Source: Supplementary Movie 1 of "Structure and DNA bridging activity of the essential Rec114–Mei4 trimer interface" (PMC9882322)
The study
Rec114 and Mei4 are needed to form the DNA breaks that start meiotic recombination. The authors study the structure and DNA interactions of a minimal purified complex, the C-terminus of Rec114 with the N-terminus of Mei4 (RM-TDB).

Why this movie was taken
It is a cell-free, single-molecule test of the wild-type domain. Two 4.89-µm streptavidin-coated beads are held in optical traps, joined by two or more biotinylated lambda DNA molecules, and moved into a flow channel with 20 nM RM-TDB, a mix of unlabelled protein and protein carrying the dye LD650. DNA is stained with SYTOX Orange. Imaging is by scanning confocal microscopy. The colour key is not stated; the blue-cyan lines between the beads appear to be DNA, and yellow may be protein, but this is unsure. Single panel; 12 frames; printed clock 00:00 to 00:31 (apparently min:s, so about 3 s per frame). Scale bar 2 µm.

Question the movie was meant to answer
Does the protein associate with the tethered DNA molecules, where, and does the arrangement of the DNA change over time?

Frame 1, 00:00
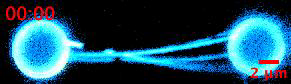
Here, a purified fragment of the meiotic break machinery meets bare DNA. RM-TDB joins the C-terminus of Rec114 to the N-terminus of Mei4, and other work describes a trimer of two Rec114 and one Mei4 with several DNA-binding surfaces. One complex could therefore grip two duplexes, which may help full-length Rec114–Mei4 gather DNA into the condensates thought to organise break formation. Lambda DNA molecules (48.5 kb, about 16 µm) span two trapped beads through biotin–streptavidin links, and SYTOX Orange marks the duplex. The test is whether 20 nM protein binds and draws separate molecules together.

At time zero, several DNAs already share a path from one bead to a junction roughly a third of the way across, then splay to separate anchors on the other. Sharp strands suggest taut or bundled DNA, whereas the diffuse lowest one is probably slack and fluctuating thermally during the scan. The junction could be an early protein bridge, but crossed or entangled tethers would look similar. A short, bright stub on one bead is probably DNA held at one end and compacted. No protein signal can be confidently separated from DNA, so binding remains unproven; if RM-TDB bridges duplexes, the junction should zip toward the splayed anchors.

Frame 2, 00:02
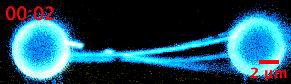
The DNA arrangement holds over these two seconds, with no zipping yet. The junction stays about a third of the way across, the upper and middle strands keep their separate anchors, and the lowest strand is still diffuse, so its slack contour is probably still free to fluctuate and has not been captured along its length. Lambda DNA relaxes thermally in well under a second, so a junction that stays put between scans is mechanically held, either by bridging protein or by tethers that were already crossed and under tension. This frame cannot separate the two. The compact stub on the bead also keeps its length.

Sparse yellowish specks now appear in the solution below the tethers, where there was almost nothing at 00:00, while the solution on the opposite side is still dark. They are probably the first labelled RM-TDB arriving as the beads enter the protein channel. The one-sidedness could be a protein front, or simply that this side was scanned later, during a rise. The specks do not concentrate on the DNA. If this is arrival, most binding is still to come, which would favour the junction having formed before much protein was present.

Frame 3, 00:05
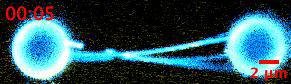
RM-TDB is probably now reaching the DNA, and the two lower duplexes have begun to pair. Yellowish specks are present on both sides of the tethers and denser on the lower side, as expected while labelled complexes are still flooding in. The junction turns much whiter, with roughly twice its earlier protein-like signal, and the upper duplex carries a small pale-yellow spot about two-thirds of the way from the junction to its anchor. The fluorescence outside the DNA is rising while the haze of DNA stain over the beads is not, so brighter staining is an unlikely cause. This is the first plausible sign of binding, though sharper, tauter DNA would also whiten.

The lower duplexes now run together for about 1.4 µm farther toward their anchors than at 00:02, in a narrower, brighter band, while their far portions stay diffuse. That is the behaviour expected if bridges capture slack DNA as thermal motion brings it into contact. The upper duplex is also thinner and straighter, so a general loss of fluctuation, through tension or flow, could contribute. The main fork between the upper and lower duplexes has not moved.

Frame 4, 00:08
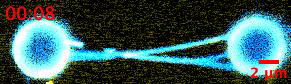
Two of the DNAs are now pairing along their length, the clearest sign so far of the zipping expected if RM-TDB bridges duplexes. The lower duplexes, diffuse near their anchors at 00:05, have drawn into a brighter, sharper band, and their split now begins about 2 µm closer to the bead, after the 1.4 µm gained in the previous scan. Closing at around 0.5–0.7 µm per second as protein arrives suggests that thermal collisions bring slack DNA into contact and protein traps each contact, so bound stretches suppress fluctuations and bring the next segments within reach. The protein-like signal also spreads along the newly paired stretch but not into the unpaired ends, although paired DNA is simply denser too. A rise in tension could also sharpen the strands, but the beads keep their separation and the upper duplex its path, which argues against bead movement as the cause.

The main fork has scarcely moved, so the upper duplex stays separate, probably because its wider angle costs more stretching. The specks in solution are denser, consistent with continuing protein arrival. The pale spot on the upper duplex has gone from its position, and a bright patch now lies nearer the anchor; a cluster that moved, or unbinding and fresh binding elsewhere, would both look like this.

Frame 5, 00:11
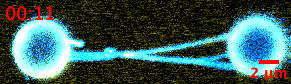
The main fork, unmoved until now, closes a little: the upper and lower duplexes become separable about 0.4 µm closer to their anchors than at 00:08. This is the first advance there that exceeds the variation between the earlier scans, and it follows the rise of protein in solution, as bridging would predict. It is small, so whether it holds will matter more than its size. The two lower duplexes also tighten slightly near the end of their shared band, but their split gains almost nothing after the rapid closure of the last two scans. Slowing is expected if bridging only balances the rising cost of stretching DNA toward fixed, separated anchors. In the bacterial DNA-bridging protein ComEA, bridging generates sub-piconewton forces and rarely forms on DNA held at more than 75% extension [PMC13168374]; a similar limit here is a guess. Simple entanglement would hold the junction in place, but does not by itself explain the closing fork.

On the bundled side, the small protrusion just before the junction is rounder and brighter. This could be a slack loop or free DNA end gathering into a compact knot, perhaps through RM-TDB bridges within one molecule. The junction and bead-bound stub remain whitish, which would fit protein concentrated where DNA is dense, but bright SYTOX staining could look similar.

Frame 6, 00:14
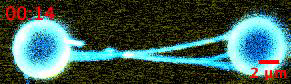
The tethered DNAs keep the arrangement reached at 00:11. The upper and lower duplexes still separate about half a micron beyond where they did at the start, so the small closure of the main fork has now lasted two scans. That is less easily put down to a single thermal fluctuation. If RM-TDB is bridging, this narrow angle is where zipping should be easiest, because the duplexes are already close and little stretching is needed to join them. A small drop in slack would give the same result. The short fork of the lower pair is essentially unchanged, consistent with a balance between bridging and tension.

The protrusion before the junction is flatter and less distinct, so my suggestion at 00:11 that it was gathering into a compact knot now looks weak; a mobile loop is more likely. The bead-bound stub keeps its length and whitish signal, so whatever holds it compact is stable over seconds.

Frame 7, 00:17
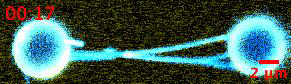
The tethered DNAs have reached something close to a standstill. The main junction holds its position, the upper duplex keeps its own path to its anchor, and the main fork keeps the half micron or so it has gained since the start, now for a third scan. The short fork of the lower pair looks blurrier and more filled, but by no more than it has varied between scans. A contact that closes after protein arrives and then stops would fit bridging balanced by tension toward the fixed anchors. Crossed tethers that lost a little slack would also stop.

The bead-bound stub is informative because it does not move. Duplex DNA bends over about 50 nm, so a free strand over a micron long should writhe and blur, yet this one stays straight and sharp. Several segments are probably bundled side by side, perhaps by RM-TDB, though its presence at time zero and possible stretching by flow leave that unproven.

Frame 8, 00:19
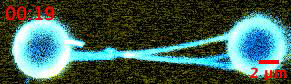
The tethered DNAs stay near their standstill: the main junction and the upper duplex hold their paths, and the main fork is no more open or closed than at 00:17. The lower pair is again diffuse near its anchors, so those last segments are probably still slack enough to fluctuate and are not stably bridged. A contact that holds beside mobile ends fits bridging stalled by tension, but also simple entanglement.

The protrusion before the junction is rounder and more distinct again, at the same place on the bundle. My description of it as a mobile loop at 00:14 needs refining: its shape fluctuates, but its base seems fixed. A slack loop pinched at its neck could behave this way, with RM-TDB or a knot as the clamp. The bead-bound stub is still straight and compact, and no new protein spot stands out on the DNA, although the upper duplex keeps the raised protein-like signal it gained at 00:05.

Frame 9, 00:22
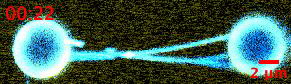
The tethered DNAs are still near a standstill at the main junction, while the lower pair loses definition at its far end. The two short arms that ran to separate anchors on the bead have blurred into one diffuse fan, so these unpaired ends are probably slack and sweep across each other during the scan. The paired stretch before them stays narrow, so the pair has not come apart.

The junction keeps its place and its whitish spot, and the duplexes remain inseparable for well over a micron beyond it before the fork opens. The shallow angle makes true contact hard to tell from strands closer than the optical resolution, so the real contact could be a small cluster of bridges, a longer zipped stretch, or tethers crossed or twisted together. The spot's whiteness fits protein there, but overlapping stained duplexes would also be bright. On the other side, the DNA widens into a bundle about a micron wide at the bead. The protrusion has flattened without leaving its place, fitting a fluctuating loop with a fixed base, and the bead-bound stub is unchanged.

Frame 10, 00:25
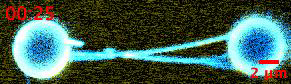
The upper duplex now carries more protein-like signal, in a pale patch over the half nearest its anchor. The strand does not get thicker or move, and the solution level is no higher than at 00:22, so more labelled RM-TDB on this duplex is a reasonable reading. If so, protein can load on a taut duplex that has no partner beside it, and binding does not depend on a pre-existing bridge. One scan leaves open a local change in DNA brightness.

The main contact does not grow. Its whitish spot keeps about the same length, and the fork opens slightly, by about 0.3 µm, giving back part of what it gained at 00:11 while still lying ahead of its starting position. Bridges forming and releasing at the edge of the contact would allow such wavering, as would thermal motion of strands near the optical resolution. The protrusion is rounder again at the same base, as expected for a fluctuating loop clamped at its neck, and the lower pair stays diffuse near its anchors, so probably still slack there.

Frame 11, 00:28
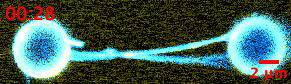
The lower two duplexes lose definition rather than pairing further: the bright band they shared at 00:25 is dimmer over its last few microns, and the diffuse fan before their anchors starts roughly 1.5 µm closer to the junction. The part still visible as a band is no wider, so the frames do not show the duplexes pulling apart. The outer DNA is probably moving more during the scan, or lies partly out of focus. Either way it is not held rigidly, which is hard to square with the 00:08 idea that every collision is trapped irreversibly; weak bridges that release within seconds remain possible.

The main contact behaves differently. The fork closes again, by about half a micron, to slightly beyond its 00:14 position, while the upper duplex bows very slightly toward the lower pair. That would fit bridges pulling the upper duplex in at the edge of the contact, though a small shift of a bead or a change in slack would bend it too. The upper duplex keeps the protein-like signal it gained at 00:25, so that signal was not a single-scan flicker. The bead-bound stub and the protrusion's base are unchanged.

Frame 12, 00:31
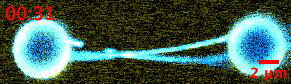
The outer part of the lower pair stays dim and diffuse for a second scan, and the dim stretch now starts about a micron closer to the junction than at 00:28. The loss of definition is therefore not one brief swing, and the pair has not drawn together again. Nearer the junction the two duplexes still share a narrow band, so they are not seen to separate. Slack DNA moving more, or drifting out of focus, would explain this without protein; weak RM-TDB bridges letting go of the outer stretch is a guess. The lower pair's protein-like signal is lower than in the middle of the movie, but its DNA signal has dimmed too, so this does not show unbinding.

The main fork holds its new position, about 0.9 µm closer to the anchors than at 00:00, and the upper duplex keeps its slight bow and its pale, protein-like signal for a third scan. A contact that advances in small steps and wavers at its edge would be expected if bridges form where duplexes meet at a shallow angle and tension limits their spread, yet crossed tethers losing slack remain possible. The protrusion has flattened on its fixed base, and the bead-bound stub is still compact.

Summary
RM-TDB, the minimal Rec114–Mei4 domain, is thought to grip more than one duplex, which could help gather DNA before meiotic breaks. Here several lambda DNAs join two beads, already meeting at a junction about a third of the way across at 00:00. Yellowish signal, probably labelled protein, appears in the solution at 00:02 and climbs steeply to 00:08, then more slowly to about 00:20. As it arrives, the lower two duplexes pair: their split moves about 3.4 µm toward their bead between 00:02 and 00:08, and protein-like signal roughly doubles at the junction and nearly doubles along the upper duplex by 00:05. Progress is then small. The main fork between upper and lower duplexes closes about 0.4 µm at 00:11, holds, wavers back at 00:25, and ends about 0.9 µm beyond its start. The upper duplex gains further signal at 00:25 and keeps it, while the outer part of the lower pair dims and blurs from 00:28 without recovering. This fits bridging limited by tension toward fixed anchors, but crossed tethers and changing slack could produce part of it.

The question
Protein association is likely, though not proven. Protein-like signal rises on the junction, the upper duplex and the paired lower stretch, and later on the bundle, above the rise in solution and while the haze of DNA stain over the beads falls. It is not confined to the junction. In another movie of this study, a single tether in similar solution signal shows only weak signal on the DNA and no steady gain for over 70 s, so free protein alone does not whiten a tether; that movie's protein variant is unknown to me. Doubt remains because the colour key is uncertain, bright or sharpened DNA also appears white, and the bead rims whiten too. DNA arrangement does change: rapid pairing of the lower duplexes by 00:08 and a slow, small closure of the main fork. The junction itself predates visible protein, and zipping never reaches the anchors. Separate channels and a no-protein control are needed.

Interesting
First, pairing is fast where DNA looks slack, around 0.5–0.7 µm per second, and slow at the wider main fork. Tension and opening angle may limit bridging; confidence is moderate. The bacterial bridging protein ComEA gives sub-piconewton forces and rarely bridges DNA stretched beyond 75% [PMC13168374]. Moving the beads together and apart while measuring force should shift the fork reversibly if bridges set its position, and pulling should separate bridges from topological crossings.

Second, the upper duplex gains lasting protein-like signal at 00:25 with no partner beside it, after a brief spot at 00:05. Binding may not require a bridge; confidence is moderate for the signal and low to moderate for the cause. Imaging a single tether with this same protein, then washing it out, would test it.

Third, the outer lower pair loses definition over the last two scans. Weak bridges releasing, slack motion and defocus would look alike, and the frames do not show the duplexes separating. A focus series or faster scans would help. The bead-bound stub and the protrusion with its fixed base could be folded or looped DNA, but both exist at 00:00, so protein causation is doubtful.

